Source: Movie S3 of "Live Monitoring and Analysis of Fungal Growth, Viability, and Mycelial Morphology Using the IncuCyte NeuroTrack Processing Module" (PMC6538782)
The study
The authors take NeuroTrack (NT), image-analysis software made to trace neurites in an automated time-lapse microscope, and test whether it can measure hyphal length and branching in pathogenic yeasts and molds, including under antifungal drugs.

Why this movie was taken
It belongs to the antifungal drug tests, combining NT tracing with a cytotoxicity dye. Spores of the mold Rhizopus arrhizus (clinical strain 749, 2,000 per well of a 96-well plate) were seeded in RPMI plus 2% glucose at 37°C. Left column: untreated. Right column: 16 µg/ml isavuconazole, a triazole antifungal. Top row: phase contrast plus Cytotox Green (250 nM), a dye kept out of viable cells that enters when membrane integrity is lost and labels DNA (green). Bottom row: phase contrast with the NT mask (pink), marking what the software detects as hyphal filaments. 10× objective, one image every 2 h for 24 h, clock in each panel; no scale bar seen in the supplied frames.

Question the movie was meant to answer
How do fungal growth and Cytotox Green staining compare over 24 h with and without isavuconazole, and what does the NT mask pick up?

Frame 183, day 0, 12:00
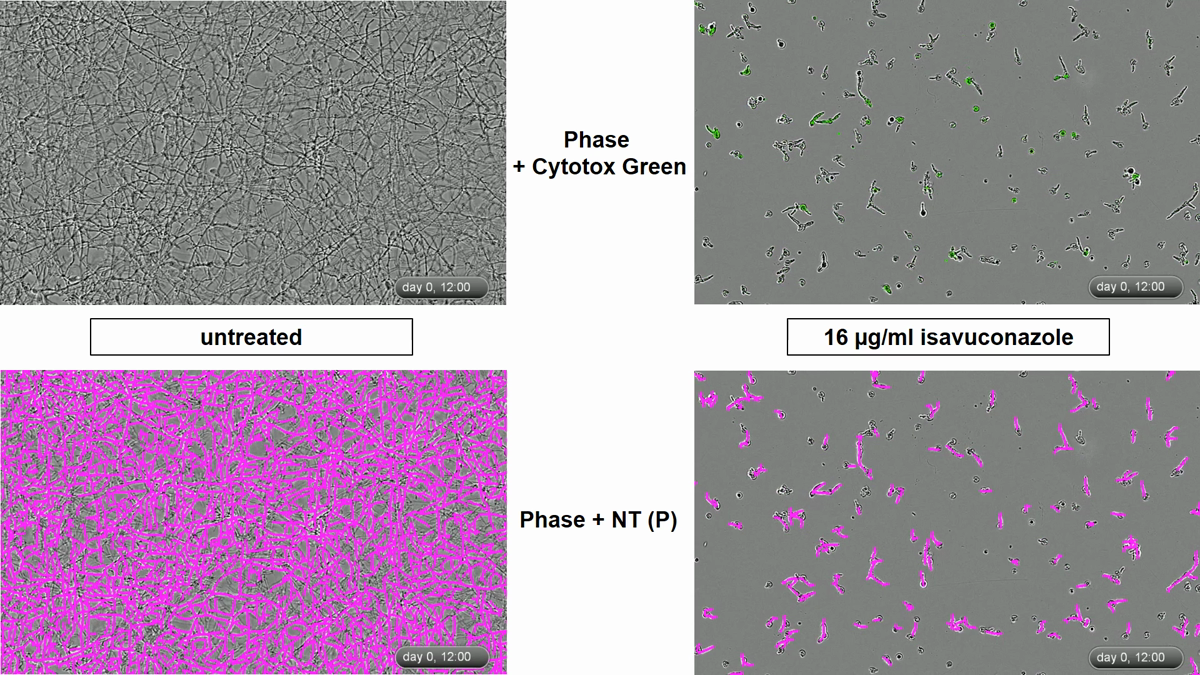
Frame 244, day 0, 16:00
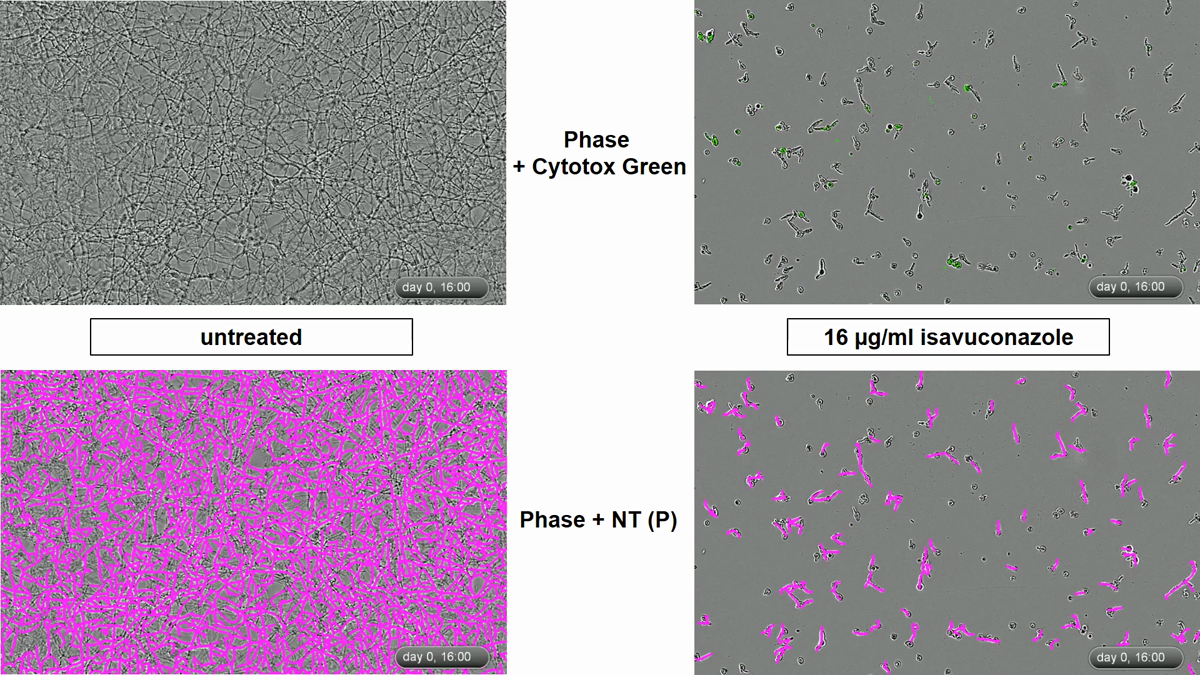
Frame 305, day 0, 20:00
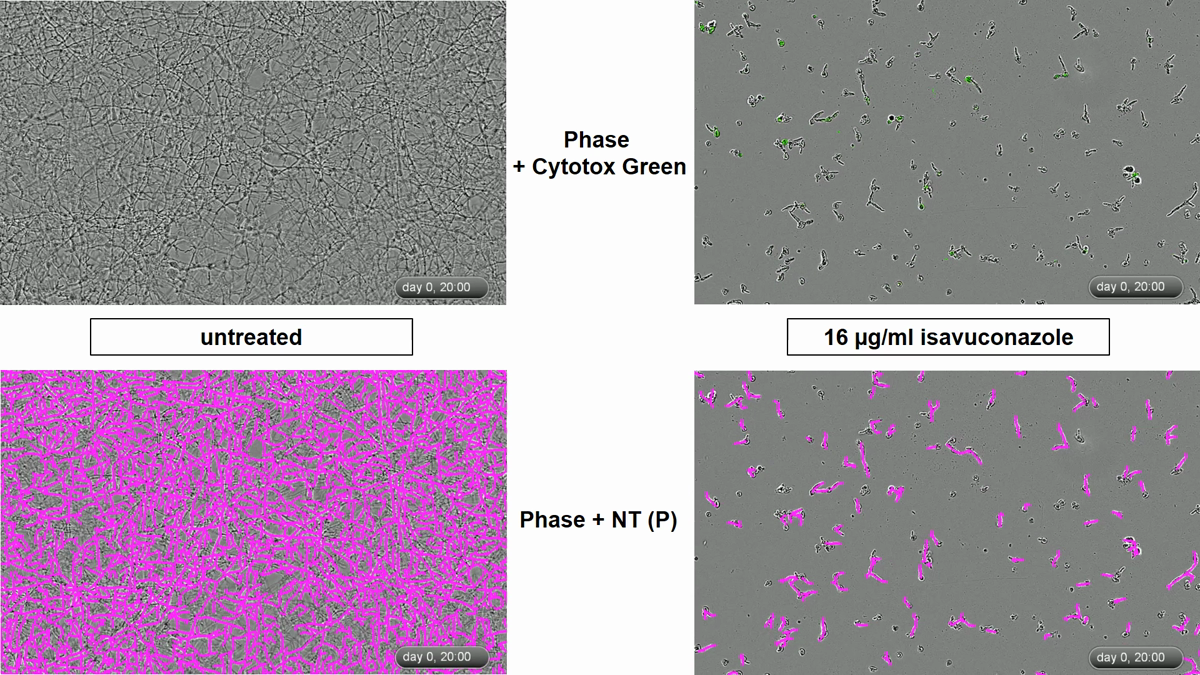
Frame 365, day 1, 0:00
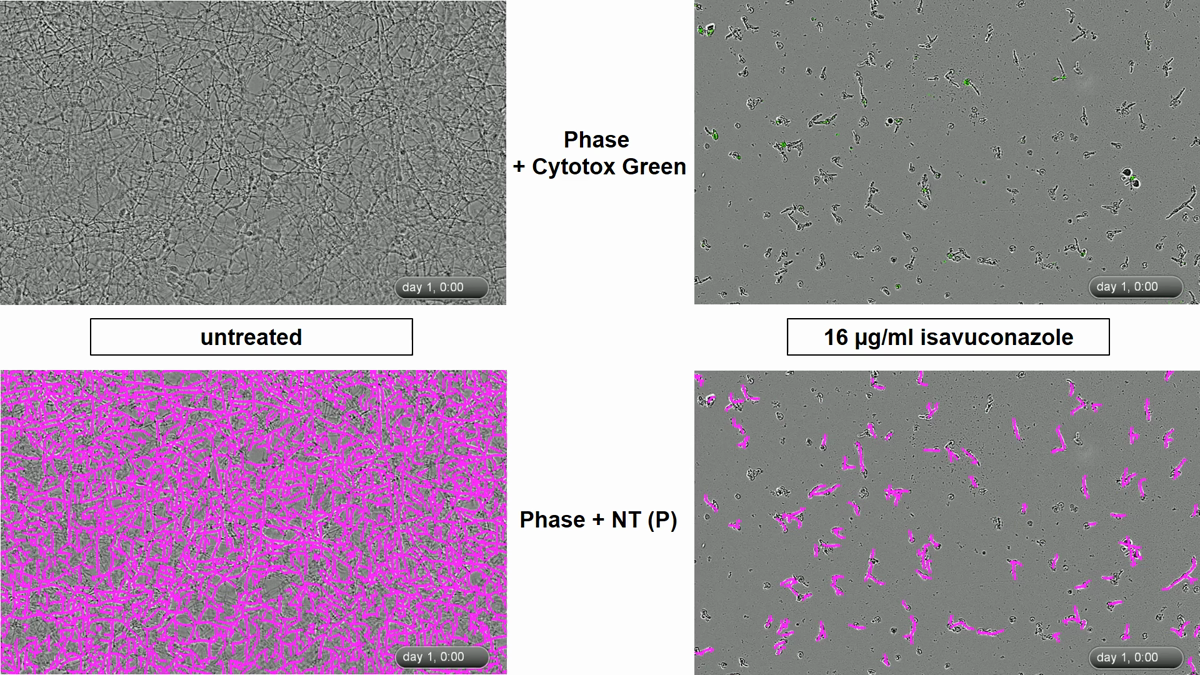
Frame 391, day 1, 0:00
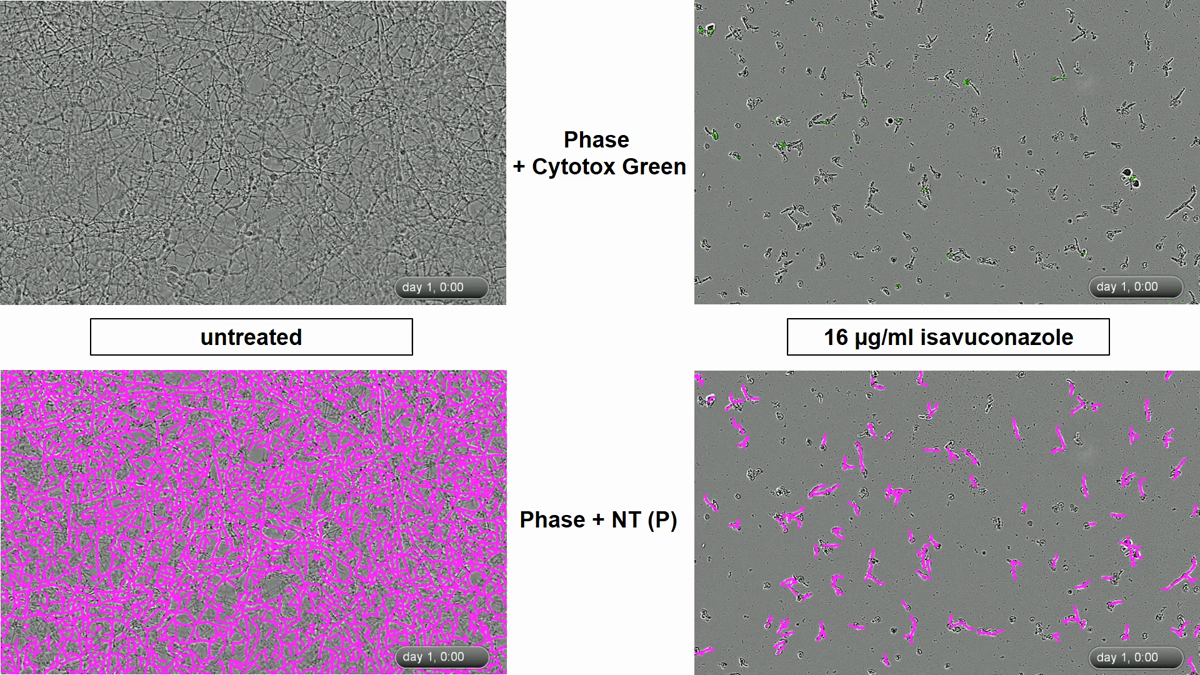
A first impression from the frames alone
A few dense, unstained treated cells enlarge evenly for hours without making a tube. Seen: a handful of round cells stay dark and without clear Cytotox Green while most of the population stains and goes pale. In one cluster two of them become larger and rounder from about 14:00–16:00 to day 1, 0:00, and the largest is about a third wider at the end. None puts out a tube. Established: germination normally goes from isotropic swelling to polarized tip growth, and azoles deplete ergosterol. Inference: these may be tolerant survivors that can still add wall and membrane but cannot maintain a polarity site, so the drug would separate expansion from polarization. They could also be late swelling spores, or cells taking up water before lysis. A surviving round form would matter for regrowth after treatment and would be missed by a length-based readout.

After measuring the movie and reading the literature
A few drug-treated mold cells keep swelling
In one mold culture given a high antifungal dose, four cells (of roughly 100 objects) were still dense at 24 hours and wider than at 14 hours without making a filament; two of the four clearly never took up the death dye, and three of the four bulged to one side rather than swelling as even balls.

What is missing comes first. Nobody tested whether these cells are alive: there is no washout, wall label, metabolic dye or replicate well, and I followed four cells chosen partly by how they look at the end.

Seen. In 16 ug/ml isavuconazole many Rhizopus cells take up Cytotox Green around 6-10 h, then turn pale. Four that I followed are still phase-dark at 24 h: the reader's pair (A1, A2), a round cell (D) and one at the upper left (G). All four are wider at 24 h than at 14 h; A1's dark body goes from 5.0 to 6.6 px. A1 ends wider (6.26 px inscribed) than any object in the untreated panel at 0 h (4.92) or the treated panel at 6 h (5.39). A1 and D never show green; A2 and G touch stained cells, so theirs is uncertain. The dye was still working, since two germlings stained at 20-22 h, with no visible ballooning first.

The reader's 'evenly' does not hold. A1 turns pear-shaped at 16-18 h beside a small body present since 2 h, G broadens along an early stub, A2 grows from a flattened body; only D stays round. These look more like stalled germlings inflating than spores that never chose a direction.

Against. One small control has no overall trend but rises by a third from 12 to 24 h. It and all four cells step up together from 22 to 24 h, when noise also rises. D changes little before then, and of three dark bodies found without selection at 12 h only A1 swelled. A1 and A2 had already gained about 20% between 14 and 22 h, so they carry the finding; D and G are weak.

Inferred. Intact cells still widening but unable to extend a tip is the best explanation (about 45%). Water uptake before lysis, early regrowth, and focus or merging remain open.

Source paper. Text, movie legend and Fig 7 give bulk stain area and hyphal length only. The other two movies have no Rhizopus and no azole.

Literature. The nearest opened paper shows A. fumigatus spores swelling without germ tubes to 24 h in Congo red (PMC8262895). Normal Rhizopus swelling ends in 4-6 h (PMC6158513). Azole killing after arrest, and azole persistence, are known in Aspergillus. What is left as new is this behaviour in a few Rhizopus cells under an azole: a new case of a known kind, on thin evidence.

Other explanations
1. Passive water uptake in dying cells before lysis, about 20%. For: azole damages membranes and no wall marker exists. Against: A1 enlarges over many hours with a dark interior; B and C lysed without visible ballooning.
2. Slow recovery towards ordinary outgrowth, about 15%. For: pear shapes of A1 and G; strain MIC 4-8 ug/ml; Fig 7D shows late rises at 2-8 ug/ml. Against: the 16 ug/ml curve is flat to 24 h and no tube is seen. Only a longer movie would separate it.
3. Focus, halo, or merging of touching bodies, about 20%. For: A1's jump at 16-18 h may include a neighbouring small body; control s376 rises late; four cells and s376 step up together at 22-24 h; noise rises. Against: A1 rose +20% and A2 about +20% from 14 h to 22 h, before that step; A1 also grows on free sides; s290 shrinks. This rival is strongest for D and G.
4. Late normal swelling of dormant spores: unlikely for A1, already a full-sized spore body at 2 h; possible for D. Normal R. delemar swelling is over in 4-6 h (PMC6158513).

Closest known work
Nearest: PMC8262895 (opened, keyword passages): Aspergillus fumigatus spores in Congo red form no germ tubes but keep swelling up to 24 h into giant 'Quasimodo cells' with thick walls and lowered polarity genes. Same: expansion without a tube to 24 h. Differs: other fungus, wall-binding dye not an azole, whole population not rare cells. Left as new: four cells of this kind in Rhizopus under an azole, with mostly one-sided swelling.
PMC6158513 (opened, passages): Rhizopus delemar spores normally swell from 5 to 13 um in 4-6 h, then form tubes; no drug.
PMC6078979 (opened): voriconazole separates growth arrest from killing in A. fumigatus; treated spores fill with wall-carbohydrate patches and die. No enlarging unstained survivors in the passages read.
PMC10100717 (opened, passages): some A. fumigatus isolates persist above the voriconazole MIC, described as germination and small colonies.
PMC12777571 and PMC6100088 (opened, no morphology hits): azole resistance and sterols in Mucorales.

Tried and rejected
Fixed-threshold segmentation was too coarse, so I used upsampled contours and edge rays. Ray tracking of germling B failed (NaN); contours and pictures were used. The NT panel cannot check size independently because pink covers the cells. Late untreated frames are hidden by mycelium; only 0 h is a clean size reference. By-eye scale from Fig 7E (about 1.9 um per movie px, A1 near 12 um) is approximate and not relied on. Dye exhaustion rejected because B and C stain at 20-22 h. Control s376 gave a mixed result and is reported as such.

